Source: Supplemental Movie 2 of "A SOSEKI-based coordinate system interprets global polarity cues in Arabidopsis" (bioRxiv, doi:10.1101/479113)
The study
The authors examine a family of five plant proteins, SOK1 to SOK5, picked up through a gene that acts downstream of the auxin-response factor MONOPTEROS. They tag each protein with YFP and ask where it sits in cells of embryos, primary roots and lateral roots, and how this relates to cell division.

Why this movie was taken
It follows SOK1-YFP over time in a living root while a lateral root initiates. It is a single-panel confocal time-lapse. Red is Propidium Iodide, which counterstains cell walls. The blue-to-green signal appears to be SOK1-YFP in false colour, probably by intensity, and the grey appears to be transmitted light; neither is stated. The clock reads 00:00 to 11:30 (hours:minutes), 24 frames, so about 30 min apart. No scale bar is visible.

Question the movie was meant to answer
Where is SOK1-YFP in the cells during lateral root initiation, and does its signal change over time?

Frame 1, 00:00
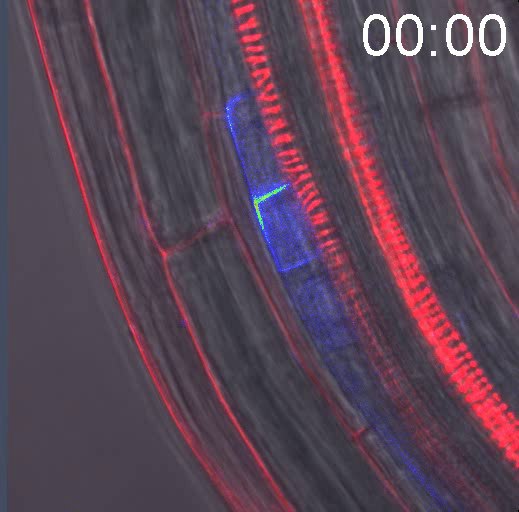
Lateral roots in Arabidopsis begin deep inside the parent root, in the pericycle cells that flank the xylem. Auxin primes some of these as founder cells; their nuclei move toward a shared end wall, and the cells divide asymmetrically across the file to give short central cells between longer flanking ones. Later divisions parallel to the root surface add layers, and the primordium pushes out through endodermis, cortex and epidermis. Each step needs cells to know their ends and their inner and outer sides. The movie asks whether SOK1-YFP marks such positions and whether this changes over time.

Here the labelled cells form one file directly against xylem with banded, Propidium Iodide-stained wall thickenings, which fits xylem-pole pericycle. SOK1 is already polarised: it is strongest on the end wall between two labelled cells and turns onto the adjoining outer flank of the lower one, suggesting that this cell holds it in one outer corner. The upper cell has a weaker accumulation at its equivalent corner, so both may share a polarity. Fainter signal fills these cells and their neighbours along the file. The pericycle is still a single layer; whether these shorter cells are already products of a founder division cannot be told from one frame.

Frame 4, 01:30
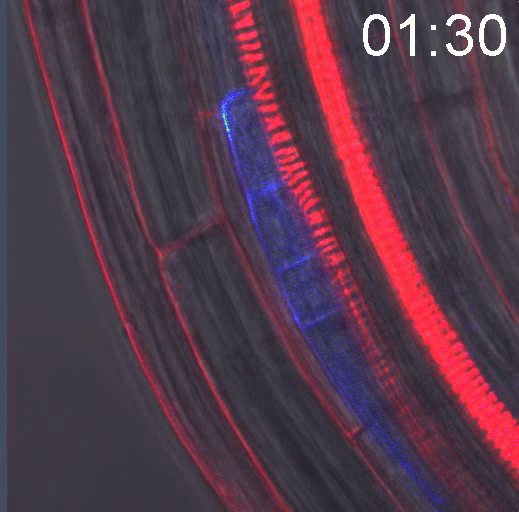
The pericycle cells remodel SOK1 polarity cell by cell. The lower cell of the bright pair loses its strong corner accumulation within the first half hour. Its interior dims as well, so release into the cytoplasm alone does not explain the loss; rapid turnover is possible. By 01:30, weak SOK1 is back on the same end wall and the adjoining outer flank, suggesting that the cell retains, or can rebuild, the positional cue. Over the same interval the upper cell gradually strengthens its own outer corner, supporting the shared polarity proposed earlier.

The changed appearance of the xylem suggests a focal shift, which may exaggerate the loss, but the opposite trends in adjacent cells argue against a uniform change in detection.

Farther down the file, SOK1 now outlines a short cell with a distinct lower end boundary. This could be a new division wall or an existing one that has gained SOK1; Propidium Iodide does not resolve which. No division parallel to the root surface is visible, so the pericycle remains one layer.

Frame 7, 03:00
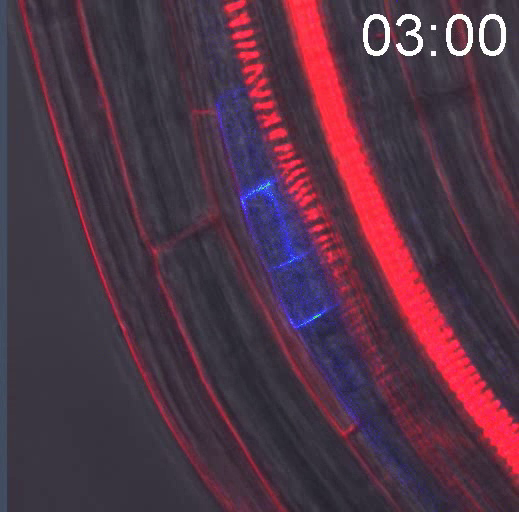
The lower cell of the original bright pair has probably divided parallel to the root surface, giving this part of the pericycle its second layer. A faint SOK1-lined boundary runs most of the cell's length by 02:00, starting near a bright patch on the inner part of the upper end wall. By 02:30 it clearly reaches the lower end wall, separating a wider outer daughter from a narrow inner one against the xylem. Propidium Iodide does not show a new wall, but the steady strengthening beside undivided neighbours argues against focal drift alone.

The order is loss of the corner at 00:30, its return by 01:30, then the boundary, about one and a half hours after the loss. The positional cue therefore probably outlasts the loss. A wall could exist before it gathers SOK1, so the loss may belong to mitosis itself rather than precede division. The upper cell may be starting the same sequence: it loses its strong corner between 01:30 and 02:00, and a weaker one is back by 02:30. The short cell below remains undivided and strengthens SOK1 at its lower end.

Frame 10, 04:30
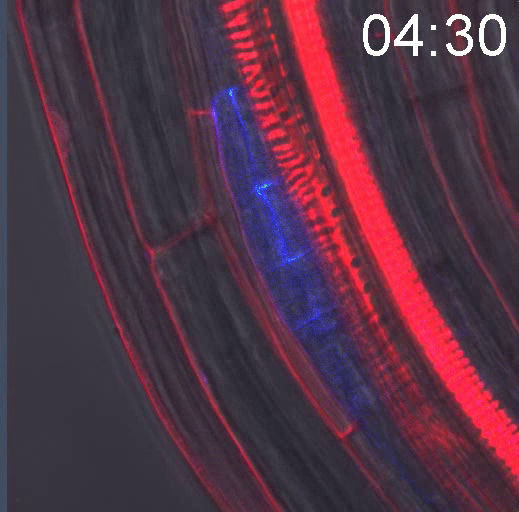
The upper cell has probably now divided parallel to the root surface too, extending the second layer along the file. A faint SOK1-lined boundary appears in it by 03:30, strengthens by 04:00 and runs its whole length by 04:30, leaving a narrow inner daughter against the xylem. It appears about one and a half hours after the cell lost its corner and about an hour after the corner began to return, so a second cell follows the order of loss, return and boundary.

In the first divided cell, SOK1 initially builds up where the new boundary meets the upper end wall. Between 04:00 and 04:30 the outer daughter loses its outer corner and the outer part of that end wall. The remaining signal brackets the inner daughter, so that daughter may now hold SOK1 at its own outward-facing corners, although confocal resolution cannot say which side of the boundary carries it. The corner kept just after division was therefore transient.

The short cell below abruptly loses its lower-end SOK1 between 03:30 and 04:00 while its interior stays labelled. Faint signal returns there by 04:30, mainly on the inner part, so it may divide next. Focus shifts again, but the inner signal persists beside these losses.

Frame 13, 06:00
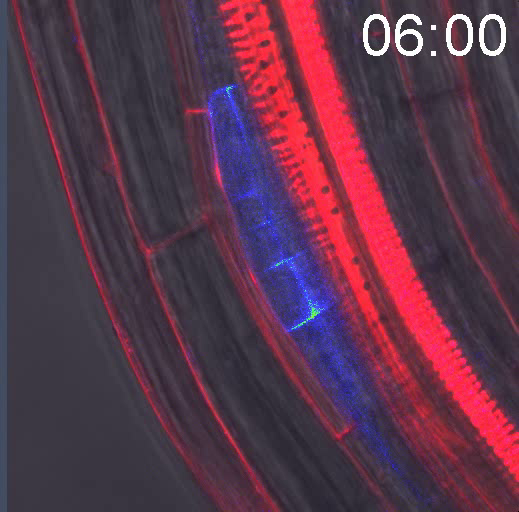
The short cell has probably now divided parallel to the root surface too, as predicted, so the second layer spans three neighbouring cells. A faint SOK1-lined boundary appears in it by 05:00 and runs its length by 05:30. This is about an hour after it lost its lower-end signal and half an hour after that signal began to return, a third case of the same order. By 06:00 SOK1 is strongest where this boundary meets the lower end wall and along the outer part of that wall, much as in the first cell soon after division.

The first divided cell continues to remodel. SOK1 is strong on the inner parts of both its end walls at 05:00, then largely disappears from the upper one by 05:30, while the inner daughter's interior stays labelled. The outer daughter meanwhile regains SOK1 on the outer part of that upper end wall by 05:30–06:00. If the order seen so far also holds for daughters, one or both may be dividing again. At 06:00 a faint short line crosses the outer daughter from the layer boundary. This could be a new transverse wall, but a single appearance during another focal shift cannot establish that.

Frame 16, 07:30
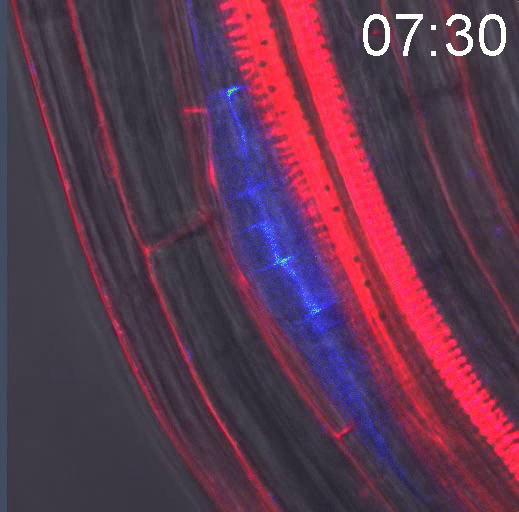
The outer daughter of the first divided cell has probably divided again, this time across the file. The faint line seen at 06:00 stays in the same place at 06:30, 07:00 and 07:30, resolving the earlier doubt, although Propidium Iodide still shows no wall. It appeared about one and a half hours after this daughter lost its outer SOK1, so the same order may apply to daughters.

The other two pairs now repeat the first cell's shift. The upper cell's outer daughter loses SOK1 from its outer corner by 06:30. The short cell's outer daughter keeps it on the lower end wall until 07:00 and loses most by 07:30. Each loss comes two and a half to three hours after the layer boundary appeared. SOK1 remains where the boundary meets the end walls, probably marking the inner daughters' outward-facing corners. If the pattern holds, these two outer daughters may divide next.

The primordium is also widening. At the first cell, the tissue between xylem and endodermis is about half as wide again as at 01:30, and the gap occupied by the endodermis has narrowed. A weak SOK1-lined boundary now continues below the short cell, so a fourth cell may be forming two layers.

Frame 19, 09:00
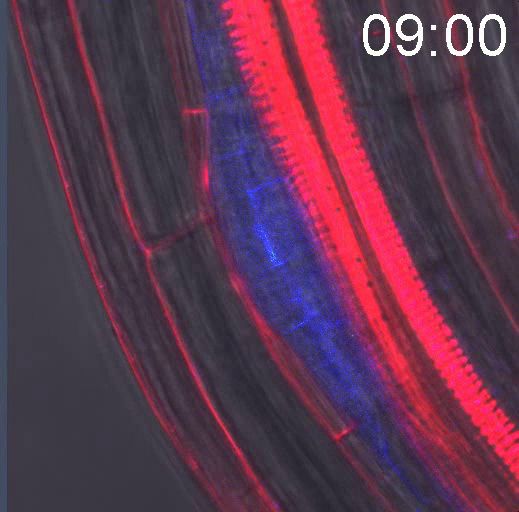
The upper cell's outer daughter has probably divided across the file, as predicted. A faint SOK1-lined boundary crosses it from 08:00 and is clear by 09:00, first appearing about one and a half hours after it lost its outer corner. The short cell's outer daughter may be following: SOK1 returns to the outer part of its lower end wall by 08:30, and at 09:00 a short faint line branches into it from the layer boundary, again about one and a half hours after its loss. Propidium Iodide still shows no new walls.

The flanking inner daughters now lose SOK1 in turn. The upper cell's inner daughter loses its bright corner and most of the boundary label by 08:00; the short cell's loses most of its own by 08:30. Both keep interior signal, so the polar pool is lost without emptying the cell of SOK1. If the pattern holds, they may divide next.

Between them, the first cell's inner daughter keeps SOK1 along its outward face and on the inner part of its upper end wall. A very faint line crosses it at the level of the outer layer's cross-wall, so this daughter may have divided too, with low confidence. Signal over the whole primordium does not fall steadily, so bleaching does not explain these losses.

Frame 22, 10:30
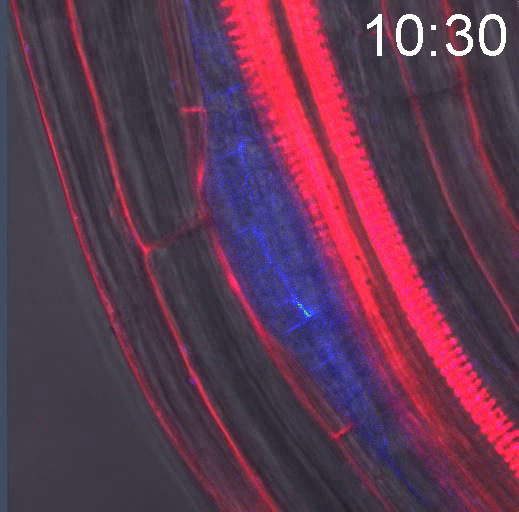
The primordium's inner daughters rebuild SOK1 polarity, and the upper cell's has probably divided across the file. Its regained label is confined to a spot on the layer boundary beside the outer cross-wall, and from there a faint line runs inward to the xylem side from about 09:30, clearer by 10:30. The spot may be the new outward-facing upper corner of the lower of two inner cells. The short cell's inner daughter, which had lost most of its signal by 08:30, has a bright outward-facing lower corner by 09:30 and keeps it to 10:30 with no line across it. Loss is therefore not always followed by a visible new boundary.

The first cell's outward face now behaves as two halves. By 10:00 the lower half of its boundary loses SOK1 while the upper half and upper end wall stay bright; by 10:30 the upper half and end wall are lost and the lower half returns. The break lies beside the cross-walls, so two inner cells acting half an hour apart are probable. Opposite changes argue against bleaching, though focus may contribute.

In the outer layer, the short line across the short cell's outer daughter persists, supporting a division there, and a line also appears in the fourth cell's outer part by 09:30, either a new wall or a relabelled end wall. No third layer is visible.

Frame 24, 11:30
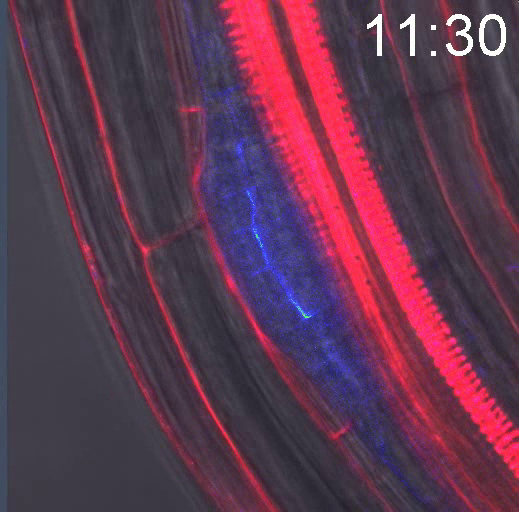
The inner cells derived from the first cell and the short cell now restore polar SOK1 along their outward face. The first cell's boundary refills in stages, its lower half by 11:00 and its upper half by 11:30, joining the short cell's label in a nearly continuous line between the layers. The line hooks onto the inner part of the end wall at the short cell's persistent lower corner, supporting localisation in the inner layer. This gain shows that SOK1 can still accumulate and argues against bleaching as the main cause of earlier losses.

The short cell's outer daughter, meanwhile, loses most SOK1 from the outer part of its lower end wall by 11:00. Faint cross-walls branch mainly into the outer layer, but the line across the upper cell's inner daughter persists, so both layers are probably being divided across the file. Some cross-walls fade as others stay, so SOK1 does not mark a wall permanently.

The primordium is now about 1.8 times as wide at the first and short cells as at 00:30, and the overlying endodermal wall bows outward over it. No third layer is visible. Overall, SOK1 repeatedly leaves and returns to cell edges, at the end most strongly where the two layers meet.

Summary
Xylem-pole pericycle cells build a lateral root by turning one cell layer into two, and SOK1 repeatedly leaves and returns to their edges as they do so. At 00:00 SOK1 marks an end wall and adjoining outer corner in a single-layered file. Three neighbouring cells lose polar SOK1, regain it weakly within about an hour, then each gains a SOK1-lined boundary parallel to the root surface, first seen at 02:00, 03:30 and 05:00, probably new division walls. A fainter boundary later continues into a fourth cell. SOK1 holds the old outer corners and end walls for two and a half to three hours after each boundary appears, then concentrates where the boundary meets the end walls. The three outer daughters probably divide across the file next, with lines visible from 06:00, 08:00 and 09:00. Among inner daughters, the upper cell's probably divides across the file from about 09:30, the first cell's may do so, and the short cell's rebuilds SOK1 without a visible line. By 11:30 SOK1 forms a nearly continuous line between the layers, and the primordium is about 1.8 times its starting width at its broadest, under a bowed endodermal wall. Propidium Iodide does not resolve the new walls, so the divisions are inferred from SOK1 itself.

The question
The movie answers this partly. SOK1 is polar, sitting at cell corners and adjoining edges above a weaker interior signal, and its distribution clearly changes. At 00:00 it occupies the outer corner and end wall. At 03:00 it also lines the first layer boundary. At 06:00 it is strongest where a boundary meets an end wall, and by 11:30 it runs mainly between the layers. Opposite changes in neighbouring cells argue against focus alone, and signal over the whole primordium does not fall steadily, which argues against bleaching. The movie does not show which side of a shared wall carries SOK1, and focal shifts limit intensity comparisons. With one root and no perturbation, it cannot show whether SOK1 controls division. In other work, misexpressed SOK1 tilts division planes in the root, and mutations that block its polymerisation weaken both its polar position and this effect (PMC7042713).

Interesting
1. SOK1 left cell edges roughly 1–1.5 hours before a new SOK1-lined boundary appeared in six outer or undivided cells, and about 1.5–2 hours before in one inner daughter. In the first three cells it returned to the old edge in between. This could mean cell-cycle-linked clearance, perhaps during mitosis itself, because a wall may exist before SOK1 labels it. Confidence is moderate: the order repeats, but the short cell's inner daughter lost and regained SOK1 with no line in the next three hours. Imaging with a cell-cycle reporter and a plasma-membrane marker at shorter intervals, with and without proteasome inhibition, would test this.

2. Inner daughters appear to place SOK1 at their new outward-facing edge, suggesting that they re-read the root's inner–outer axis after division. Confidence is moderate: the line hooks onto inner parts of end walls, and the two halves of the first cell's boundary empty and refill half an hour apart, beside a faint line across the inner daughter; but the side is unresolved. Mosaic expression, or plasmolysis if SOK1 follows the retracting membrane, could settle it.

3. The overlying endodermis seems to flatten. The gap between its outer wall and the pericycle, open at 00:00, narrows steadily and has almost closed over the primordium by 07:30–09:00, while the primordium widens. Endodermal shape change and volume loss over lateral roots are known from other work (PMC8827652), but focus makes confidence moderate here. Three-dimensional imaging with endodermal membrane and tonoplast markers would measure it.

